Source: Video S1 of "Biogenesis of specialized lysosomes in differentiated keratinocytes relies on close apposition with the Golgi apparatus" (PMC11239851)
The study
The authors culture human neonatal primary keratinocytes, either kept proliferative or made to differentiate by adding calcium (2 mM CaCl2, usually for 48-60 h), and use fluorescence and electron microscopy to study the form, distribution and function of lysosomes and Golgi in the two states.

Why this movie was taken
It is part of the basic description of lysosomes in differentiated cells, with no knockdown or drug. A differentiated keratinocyte expresses LAMP1-RFP, a red fluorescent protein fused to LAMP1, a membrane protein of late endosomes and lysosomes; it can also mark small carriers that transport LAMP1. Single panel, one channel shown in greyscale: brighter means more LAMP1-RFP. The cell outline and other organelles are not labelled. Live imaging; most of the paper's live imaging used an Airyscan confocal at 63X, but the instrument is not stated for this movie. 25 frames, about 8.7 s apart, with the printed clock running from 0 to 209.6 s. Scale bar 10 µm.

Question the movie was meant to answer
What do the LAMP1-labelled structures in a differentiated keratinocyte look like, and how do they behave over a few minutes?

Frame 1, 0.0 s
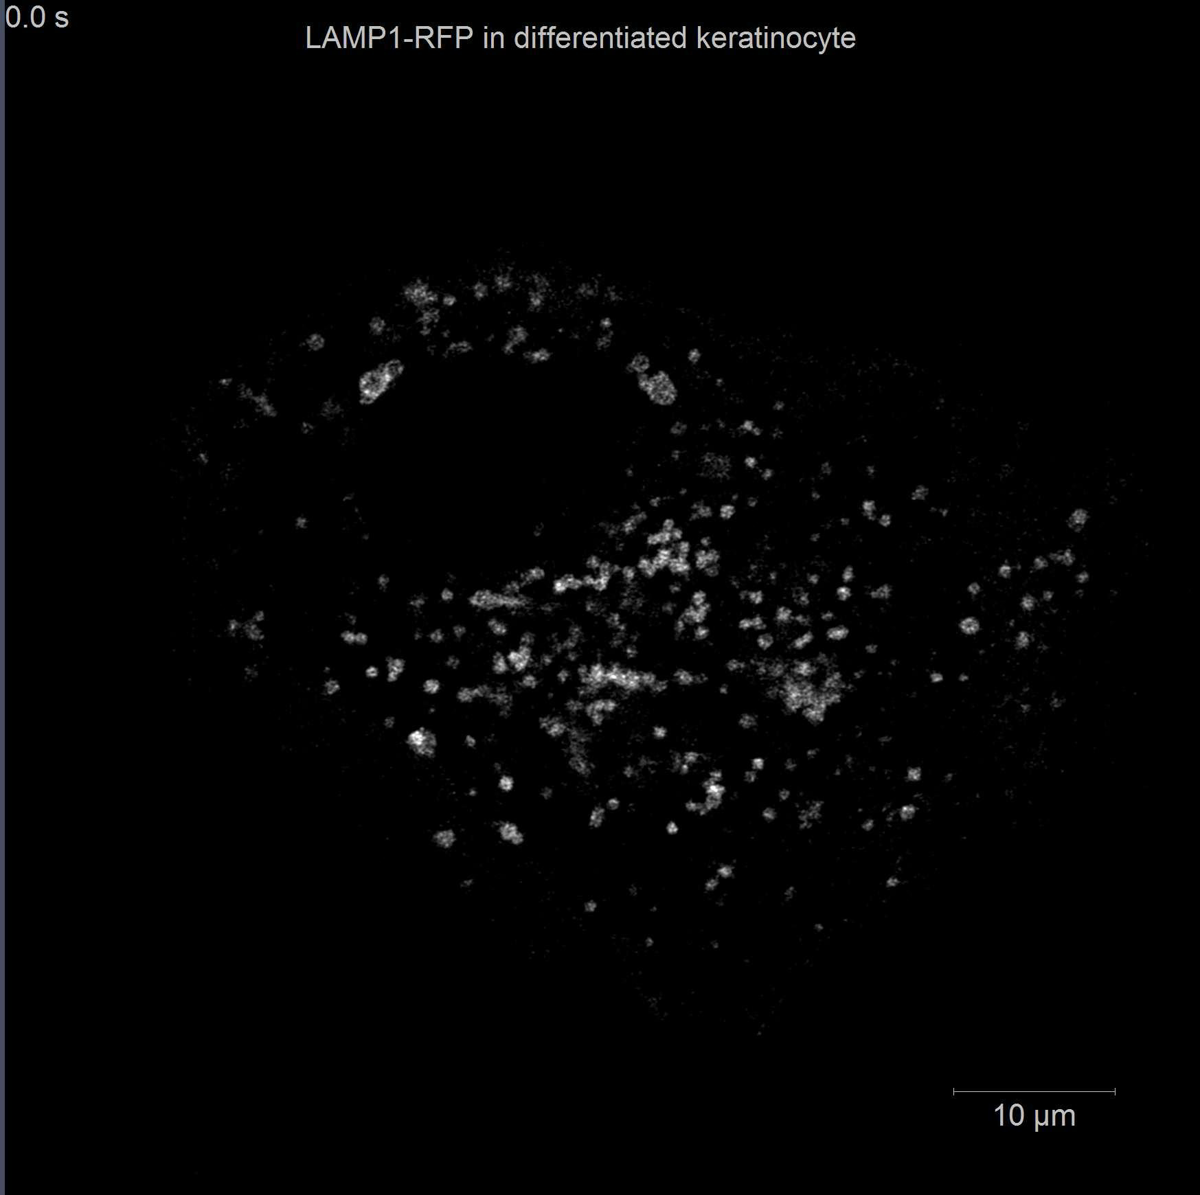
The keratinocyte carries a large, dispersed population of LAMP1-bearing organelles, most of them crowded into the cytoplasm on one side of a signal-free oval, about 16 µm long, that is almost certainly the nucleus. LAMP1 is a heavily glycosylated membrane protein made in the ER and processed in the Golgi, then carried to late endosomes and lysosomes, so LAMP1-RFP can mark both the degradative organelles and carriers supplying them. In other cells, kinesins move lysosomes outward along microtubules and dynein draws them back, while tethering, fusion and fission set their size and number.

Here most LAMP1 structures are separate puncta of roughly 1 µm or less, scattered from beside the nucleus to the thin periphery. Two bodies on opposite shoulders of the nuclear edge reach 2–3 µm. One has a bright rim around a dimmer interior, as expected for LAMP1 in the limiting membrane of an enlarged lysosome or endolysosome; the other is mottled throughout, which could mean internal LAMP1-bearing membranes or an optical section grazing its surface. Each touches smaller bodies. Elsewhere puncta gather into clumps, and some signal forms elongated or diffuse patches up to about 5 µm long; these could be tightly packed lysosomes, tubules, or LAMP1 in Golgi membranes, which fragment and partly overlap lysosomes in keratinocytes differentiated this way (PMC6425001). This single label cannot separate them.

One frame cannot show dynamics. The movie will test which structures stay put, travel, or exchange membrane, in an unperturbed differentiated cell.

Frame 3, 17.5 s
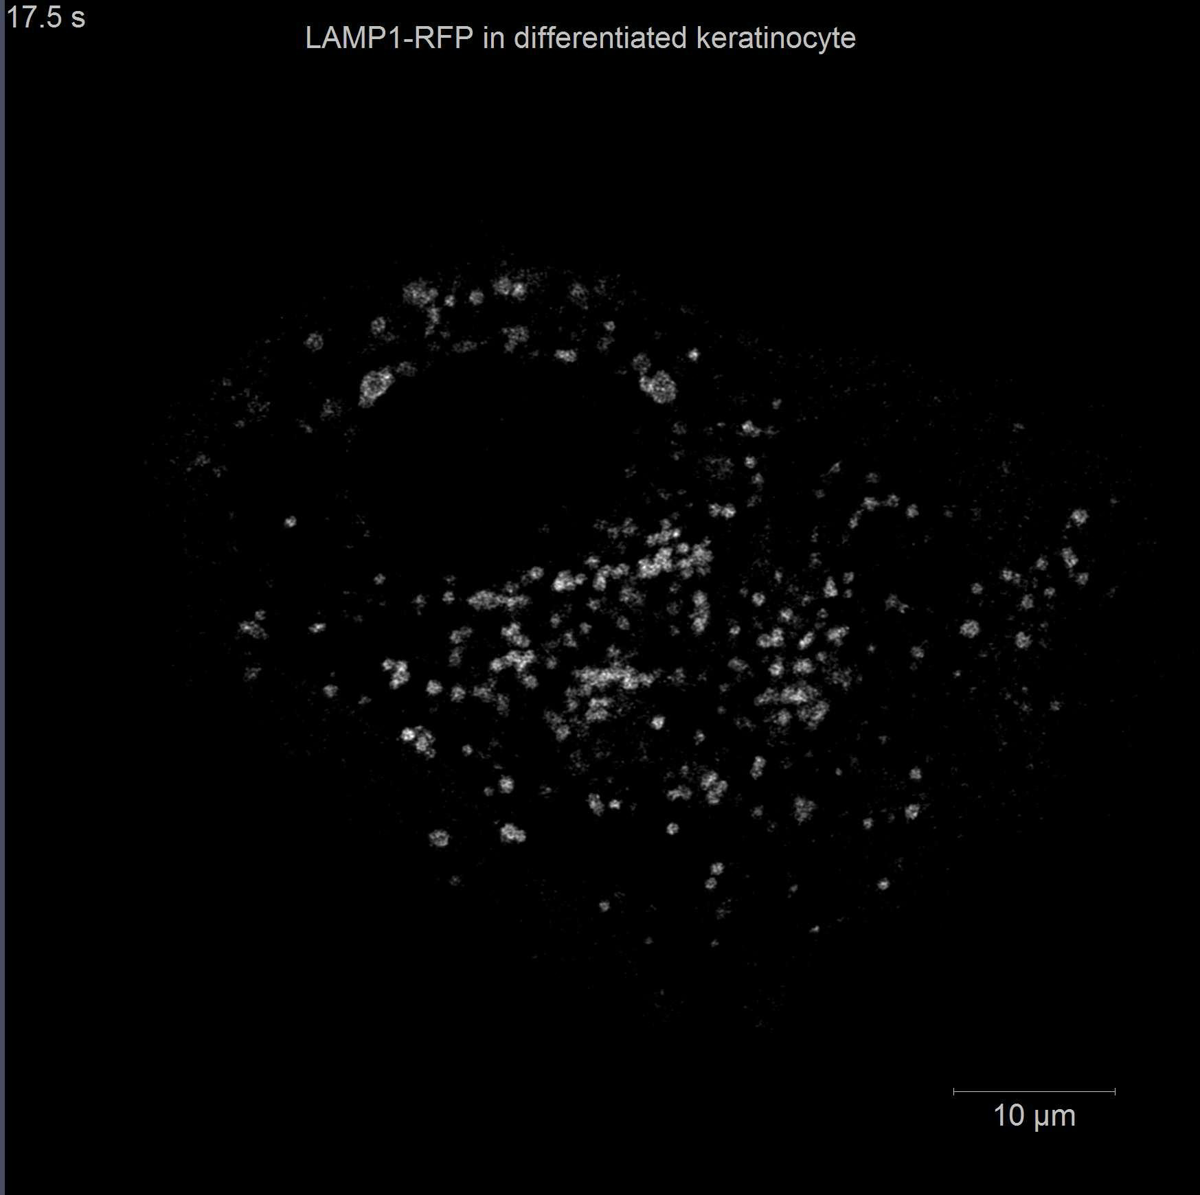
The cell keeps its overall lysosome layout while individual organelles make short, uneven moves, as expected if most are tethered or confined and only some are moving on motors at a given moment. The large organelles at the nuclear edge barely move. By contrast, a small punctum along the same edge seems to shift nearly 2 µm within about 9 s and then stop, a stop-and-go pattern typical of microtubule transport in other cells, although its identity between frames is inferred.

The large rimmed organelle loses contact with a smaller ring-shaped body, which ends up dimmer and separated by a narrow gap. The small ring already had its own outline while they touched, so two neighbouring lysosomes parting is likelier than fission, though late fission is not excluded. On the other shoulder of the nucleus, the mottled organelle stays joined to a short chain of two smaller bodies.

The diffuse patch deep in the cytoplasm now looks more like clustered separate puncta, favouring packed small lysosomes or carriers there over one continuous membrane. The elongated patch nearer the nucleus persists, so a Golgi contribution there remains possible.

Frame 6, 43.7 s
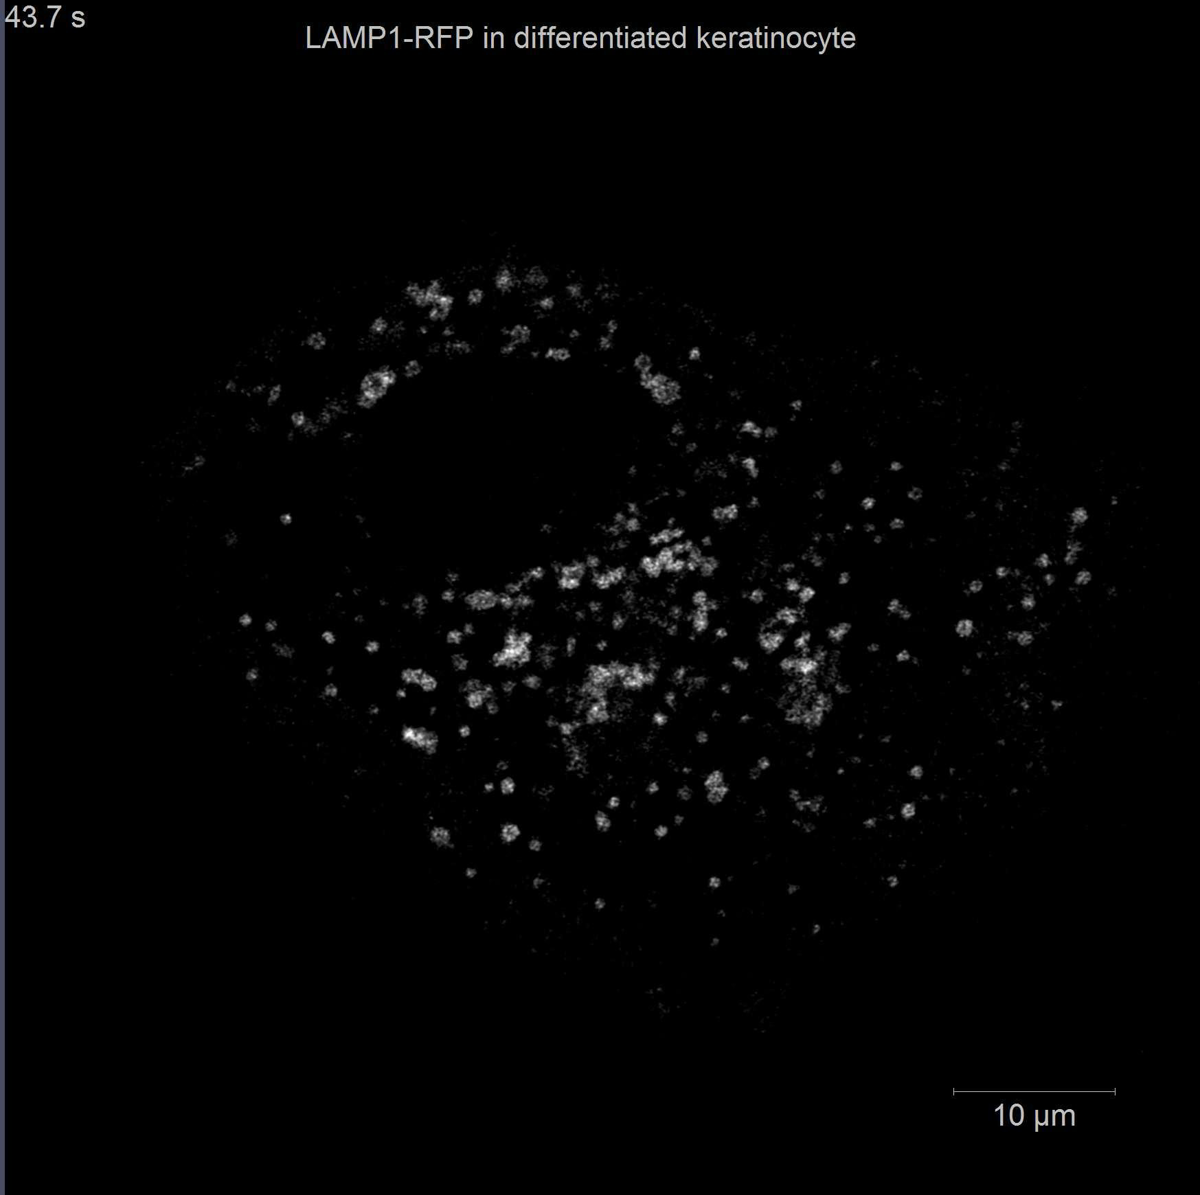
The cell is remodelling its lysosome clusters locally while the overall distribution holds. Deep to the nucleus, a loose group of LAMP1 puncta draws together over about 26 s into a brighter clump roughly 2 µm across. Motor-driven gathering and tethering could do this; fusion is possible, but the clump still looks lumpy, so membrane merger is not shown.

A short, curved row of signal in the outer cytoplasm gives way to separate puncta within about 9 s, as expected if a tubule broke up or lysosomes sharing a microtubule track dispersed.

The deep patch separates into puncta, then becomes diffuse again, so my preference for packed small lysosomes there is weaker. The elongated patch nearer the nucleus bends but persists, and a faint strand strengthens beside it, leaving tubules or Golgi membrane possible.

The small ring touches the large rimmed organelle again at 26.2 s, then stands apart to 43.7 s. Its return favours two neighbouring lysosomes in intermittent contact over fission. The mottled organelle across the nucleus shows the same pattern: its two small neighbours, which stay joined to each other, part from it at 26.2 s and abut it again by 43.7 s.

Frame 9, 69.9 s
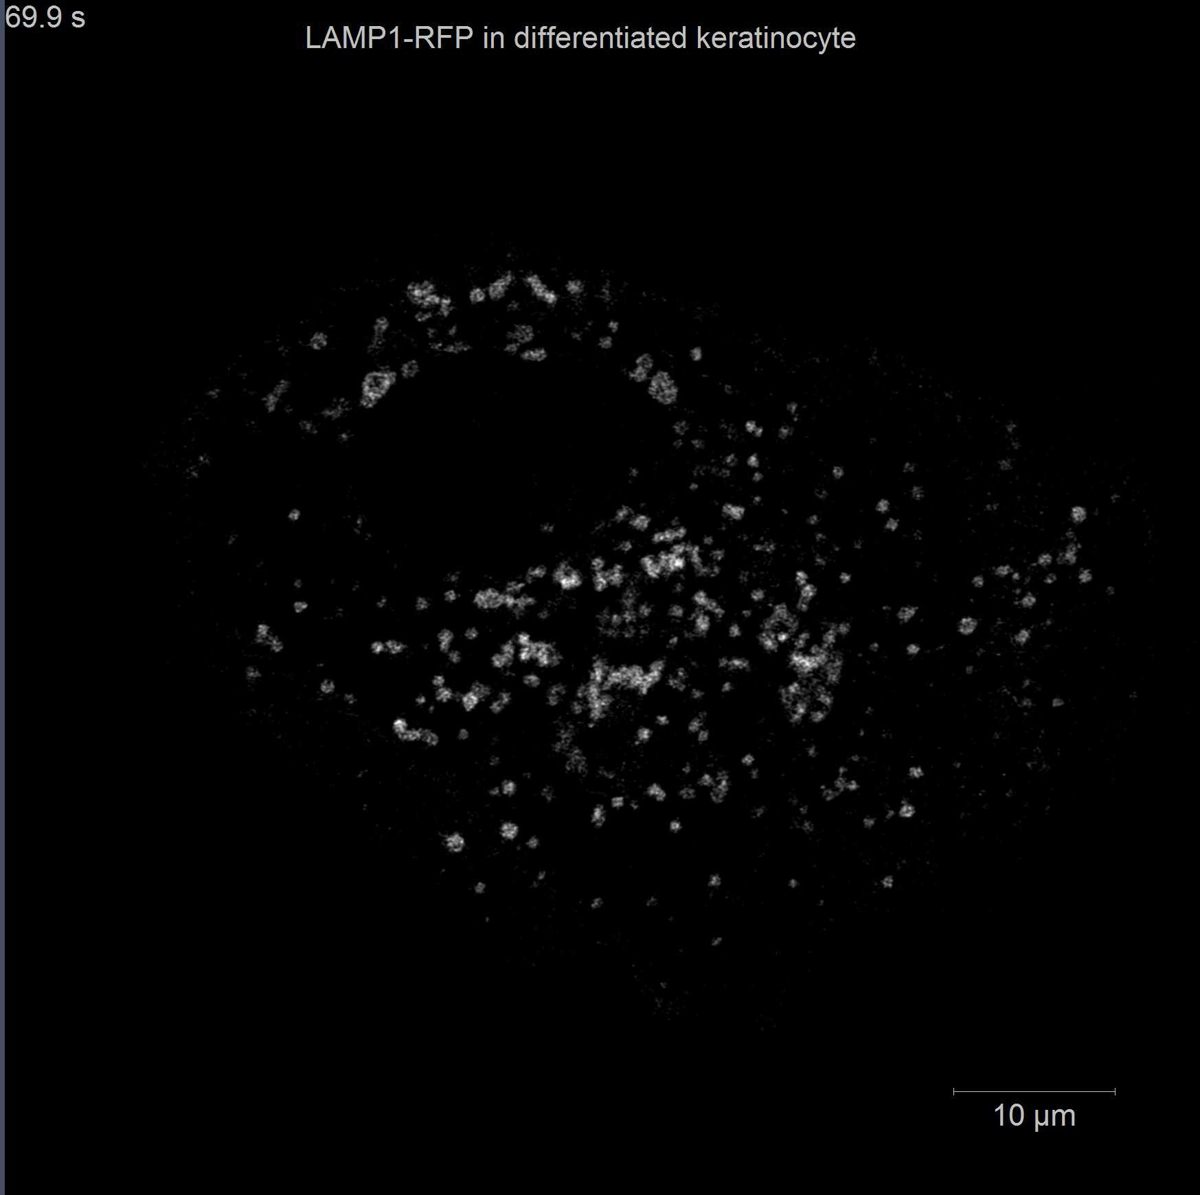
The keratinocyte's lysosome clusters prove reversible. The clump that gathered deep to the nucleus loosens within about 9 s and by 69.9 s is a string of puncta nearly 4 µm long. Its members had therefore mostly stayed separate organelles, held by weak tethering or shared tracks, so wholesale fusion is now unlikely. Nearby, a bright punctum parts from a dimmer partner at first, then caps a short curved chain. This could be a tubule drawn between them or several lysosomes lined up on one microtubule.

The deep diffuse patch again resolves into puncta, now around a dimmer centre, which shifts me back toward packed small lysosomes or carriers. The elongated patch nearer the nucleus bends and briefly looks interrupted but keeps its place, so Golgi membrane remains possible there.

The mottled organelle's two small neighbours separate from it once more and stay apart through 69.9 s, as does the small ring beside the rimmed organelle across the nucleus. In both places lysosomes lie within about 1 µm of each other without merging. The two large bodies hardly move, while many smaller puncta shift around them.

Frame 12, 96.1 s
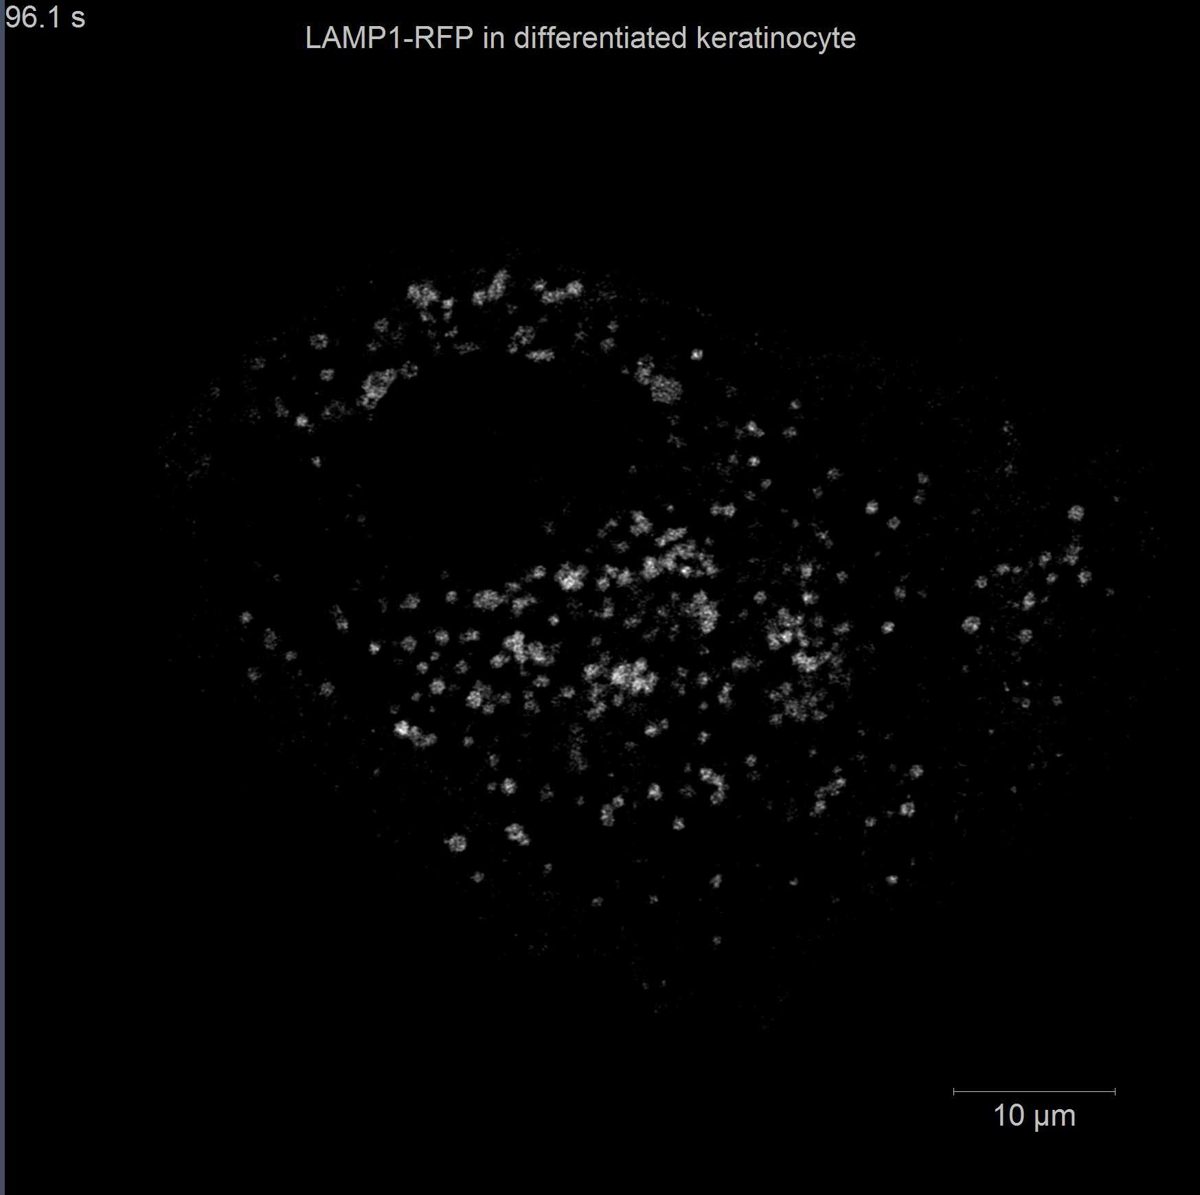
The keratinocyte keeps reshuffling lysosomes within its central clusters while most outlying ones stay almost fixed. The elongated patch nearer the nucleus, about 5 µm long at the start, draws into a lumpy clump roughly 3 µm across as its far arm breaks into separate puncta. I had kept Golgi membrane open there because the patch held its place; this change now favours a loose lysosome cluster, though without a Golgi marker a contribution remains possible.

The nearby string of puncta regathers within about 9 s, then loosens again, supporting reversible tethering or shared microtubule tracks. Closer to the nucleus, several puncta align into a short column and end as a compact clump about 2 µm across, whose uneven outline gives no proof of fusion. The curved chain keeps its bright cap but now looks like adjoining puncta.

On the opposite flank of the nucleus, a lone punctum that had kept to one small area since the start disappears from it between 87.3 and 96.1 s, just as one appears about 3.3 µm away along the nucleus. Isolated as it is, this is probably the same organelle released into a motor-driven run, although a second lysosome rising into focus would look alike.

The far peripheral group barely shifts, so those lysosomes are probably anchored or lack active motors.

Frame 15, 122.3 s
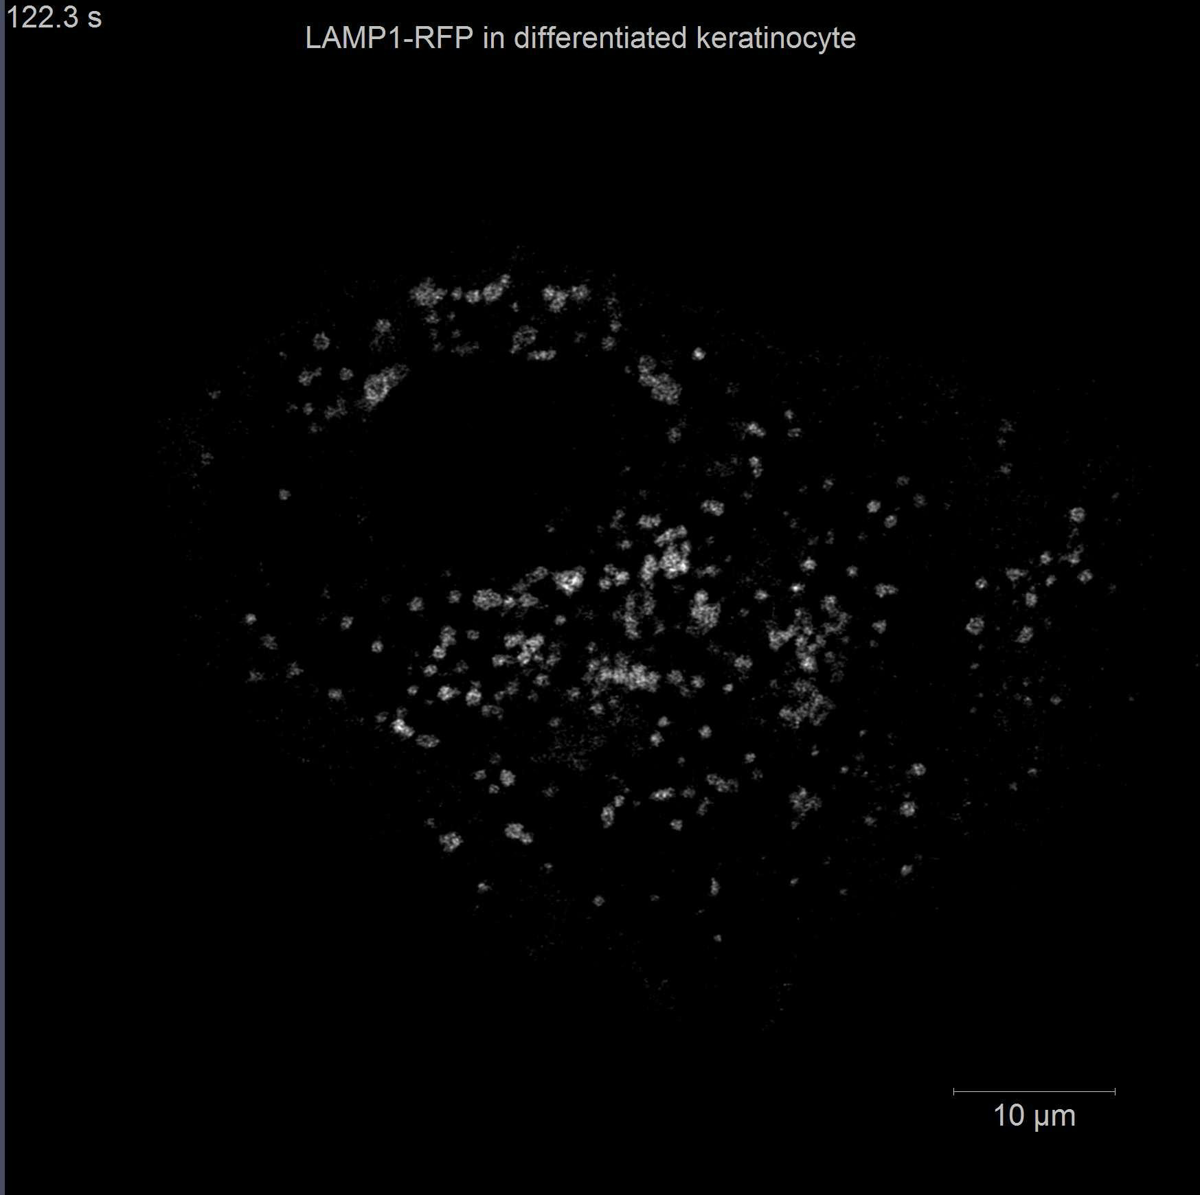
The keratinocyte keeps exchanging lysosomes between loose clusters without net gathering or dispersal. Beside the nucleus, scattered puncta draw into a bright clump about 2 µm across within about 9 s and remain together to 122.3 s. Meanwhile the lumpy central clump spreads back into a row nearly 4 µm long, further support for packed separate lysosomes there. The capped chain ends as a bright cap and a detached punctum, so a tubule is now unlikely.

On the opposite flank of the nucleus, the lone punctum moves about 2.5 µm, most of it within one 9 s interval, and then holds its place about 1 µm from where it, or its predecessor, had sat until 87.3 s. If it is one organelle, this is a return trip rather than a fresh outward run. A kinesin-driven run and pause would explain it; so would recoil of an elastic attachment.

The mottled organelle visibly parts from its two small neighbours, then abuts them again by 122.3 s. Across the nucleus, the small ring comes back against the rimmed organelle and stays there. Both reinforce intermittent contact over fission. Deeper in the cytoplasm, a faint streak broadens into a dim haze, possibly small LAMP1 carriers or lysosomes slipping out of focus.

